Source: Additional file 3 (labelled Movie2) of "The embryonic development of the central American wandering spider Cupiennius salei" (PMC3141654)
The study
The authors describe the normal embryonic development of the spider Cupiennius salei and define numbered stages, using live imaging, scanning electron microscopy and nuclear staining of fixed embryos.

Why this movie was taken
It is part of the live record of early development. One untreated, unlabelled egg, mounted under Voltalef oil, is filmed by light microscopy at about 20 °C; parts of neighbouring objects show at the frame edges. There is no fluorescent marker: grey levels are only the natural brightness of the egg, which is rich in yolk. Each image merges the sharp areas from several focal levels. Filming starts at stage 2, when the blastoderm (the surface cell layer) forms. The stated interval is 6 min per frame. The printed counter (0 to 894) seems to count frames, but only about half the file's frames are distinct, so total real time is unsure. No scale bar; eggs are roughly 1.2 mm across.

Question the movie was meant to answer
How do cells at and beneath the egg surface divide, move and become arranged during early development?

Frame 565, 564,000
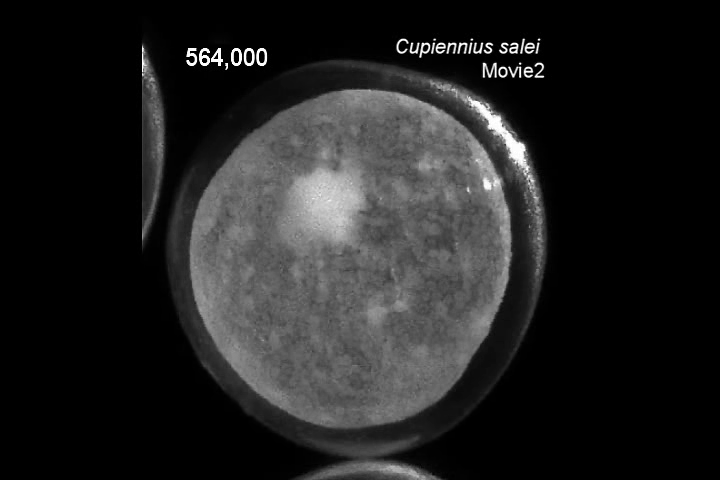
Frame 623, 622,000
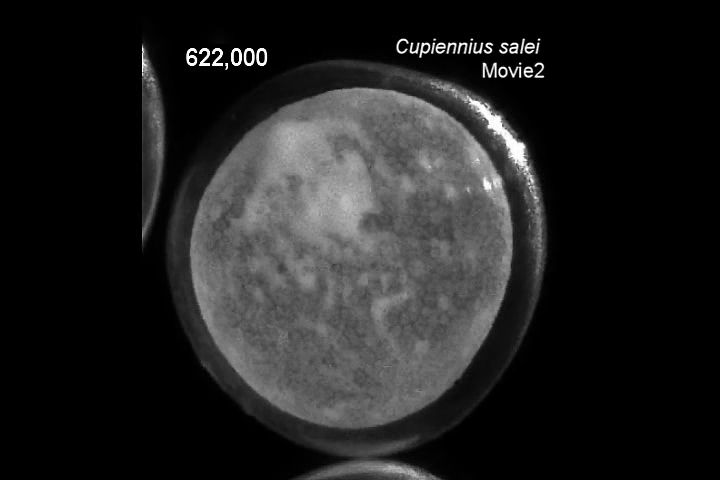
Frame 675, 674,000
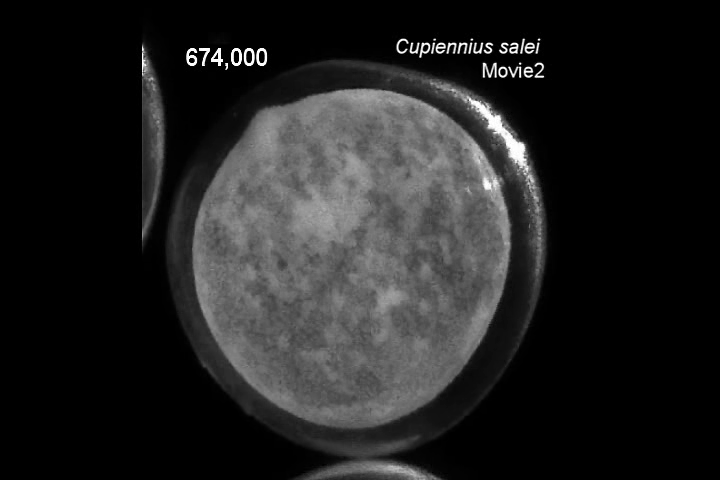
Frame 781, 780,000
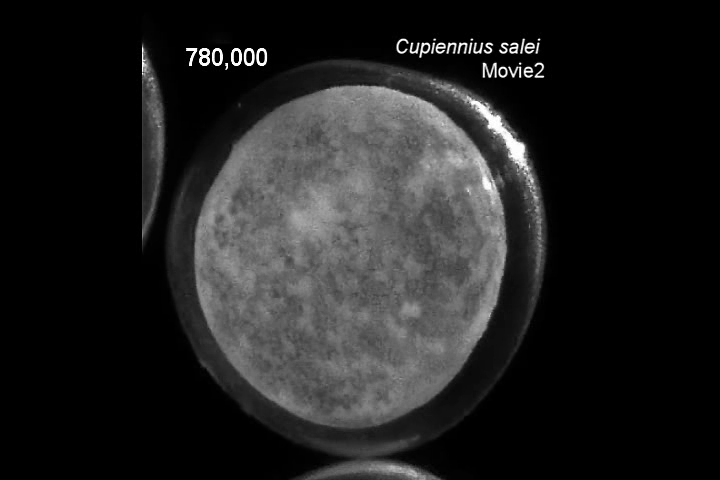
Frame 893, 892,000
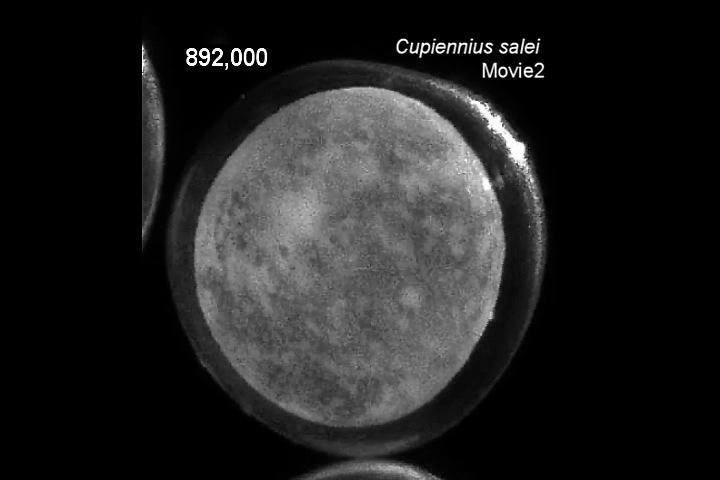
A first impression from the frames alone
Surface convergence toward the thickening reverses into outward movement once the cumulus leaves. Frames and notes: surface texture moves inward by about 45-65 µm during clock 460-564, then outward by about 35-50 µm during 674-780, then stops. The two displacements are of similar size and the reversal comes around the time the mound disperses and the lobe departs. Inference: the surface layer may be partly elastic and recoil when the pull of the packed mound is released. Alternatively, internalized cells spreading beneath may carry the surface outward, or the germ disc may expand actively. The background does not describe such a reversal.

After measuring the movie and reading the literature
Spider egg: outward flow is mostly beneath surface
In one filmed spider egg, fine surface texture slides about 0.1 mm toward the gastrulation site and regains only about a quarter of that; most of the later outward flow looks like brighter material spreading beneath, which the authors had already described.

What could not be tested comes first: the movie merges focal levels, so depth is inferred from texture, and tension was not measurable. The test for clumps moving on contact with migrating cells came out against it.

During gastrulation, surface cells of a spider egg gather toward a bright thickening. Internalised cells later leave it: one large cluster, the cumulus, and many scattered cells. The first reader saw surface texture move in, then out by a similar amount, and suggested elastic recoil.

The inward half is real. With egg rotation fitted out, fine texture, which includes cell outlines, moves inward by more than 20 µm in 120 of 120 windows (median 91 µm). Shell drift is negligible.

The outward half differs by texture. Between clock 620 and 740 the fine texture moves outward in 102 of 120 windows, but by a median of only 22 µm, a quarter of its inward path; just 16 windows regain more than half. Coarse bright patches regain a median of 69%, and return more than fine texture in 98 of 120 windows. Kymographs show streaks leaving the thickening from clock 570-590 and crossing almost stationary lines. In the right sector the outward signal reaches 150 µm at clock 590 and 650 µm at clock 704. A synthetic test shows the fine measure follows a true warp and is little pulled by a deep layer. The best reading, in this one egg, is that most outward flow is subsurface spreading.

Several results cut the other way. The small fine return appears in all four sectors (18-38 µm), which partial relaxation would fit, although some may be bleed. A fit including the egg's edge makes it larger, near half by clock 880, but the edge is biased. Large resident clumps that moved in later move out, so the outward texture is not only new cells. Against drag by contact, onset did not follow arrival (rho 0.20, p 0.28). Against recoil, clumps displaced further inward did not return further (rho -0.37).

In the other movie, 0 of 2 usable eggs shows a sustained return; one has a transient 23 µm rebound. A third flows outward but has an uncertain pole and a shrinking outline.

The source paper already states both movements for this movie: blastoderm toward the blastopore, and cells dispersing radially beneath the ectoderm. Figures 2 and 3 show stills only. A tarantula paper describes similar spreading. Verdict: convergence confirmed; a reversal of similar size in the surface layer, and recoil as its cause, not supported; a small surface return remains unexplained.

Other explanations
1. Elastic recoil of the surface. FOR: a small outward return of fine texture in 102 of 120 windows and in all four sectors (18-38 µm); transient rebound in E4. AGAINST: median return only 25%, with >50% in just 16 of 120 windows; it begins 40-60 clock after convergence stops; most outward motion travels as a front over clock 590-704; clumps that had moved inward more did not return more (rho -0.37). No tension test possible. About 5% as the main cause; about 25% as a minor component. 
2. Spreading cells drag or push resident clumps and slightly the surface. FOR: some clumps start when streaks reach them, by eye; net motion versus crossing energy rho 0.30, p 0.03, non-independent. AGAINST: the contact test failed: onset versus arrival rho 0.20, p 0.28; median onset 10 clock BEFORE estimated arrival (IQR -23 to +20; 30 movers of 50 tracks); ridges with little crossing still moved out 21 µm; fine return in the weakly crossed sectors equals that elsewhere. About 30%. 
3. Active surface expansion. Could give the small fine return; C. salei has no dense germ disc. About 10% as a contributor. 
4. Artefact: drift, rotation, shrinkage, bleed between layers. Shell drift negligible, rotation fitted, outline changes ~3%. Bleed may supply part of the 22 µm. About 10% for the main layer difference.

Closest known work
Nearest: PMC3141654 (source, opened): reports inward blastoderm movement and outward subsurface dispersal in this same movie. Left as new: only the measurements, namely the stop near clock 580, the ~25% fine-texture return and the outward shift of resident clumps. 
PMC7128004 (opened, keyword passages): tarantula without distinct germ disc; thickening cells gastrulate and spread over the embryo at stage 5; no surface return in passages read. 
PMC4618530 (opened, keyword passages): Latrodectus and Cheiracanthium gastrulation; mentions epibolic expansion of the superficial layer; no in-then-out reversal in passages read. 
PMC4982120 (opened, keyword passages): earlier germ-disc condensation in Parasteatoda. 
PMC5574703 (opened, keyword passages): cumulus moves under ectoderm; disc opens later. 
Searches on tension or drag returned no spider paper on it.

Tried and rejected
Velocimetry without rotation removal was noisy; replaced by checks. Two-peak correlation was too coarse and mostly single-peaked. Automatic clump tracks jumped onto passing cells; not used. Slower ridge tracking came out against contact-triggered clump motion. Movie 1 fits are unreliable for E1 and E3, with outline changes of about 5-15% across eggs.

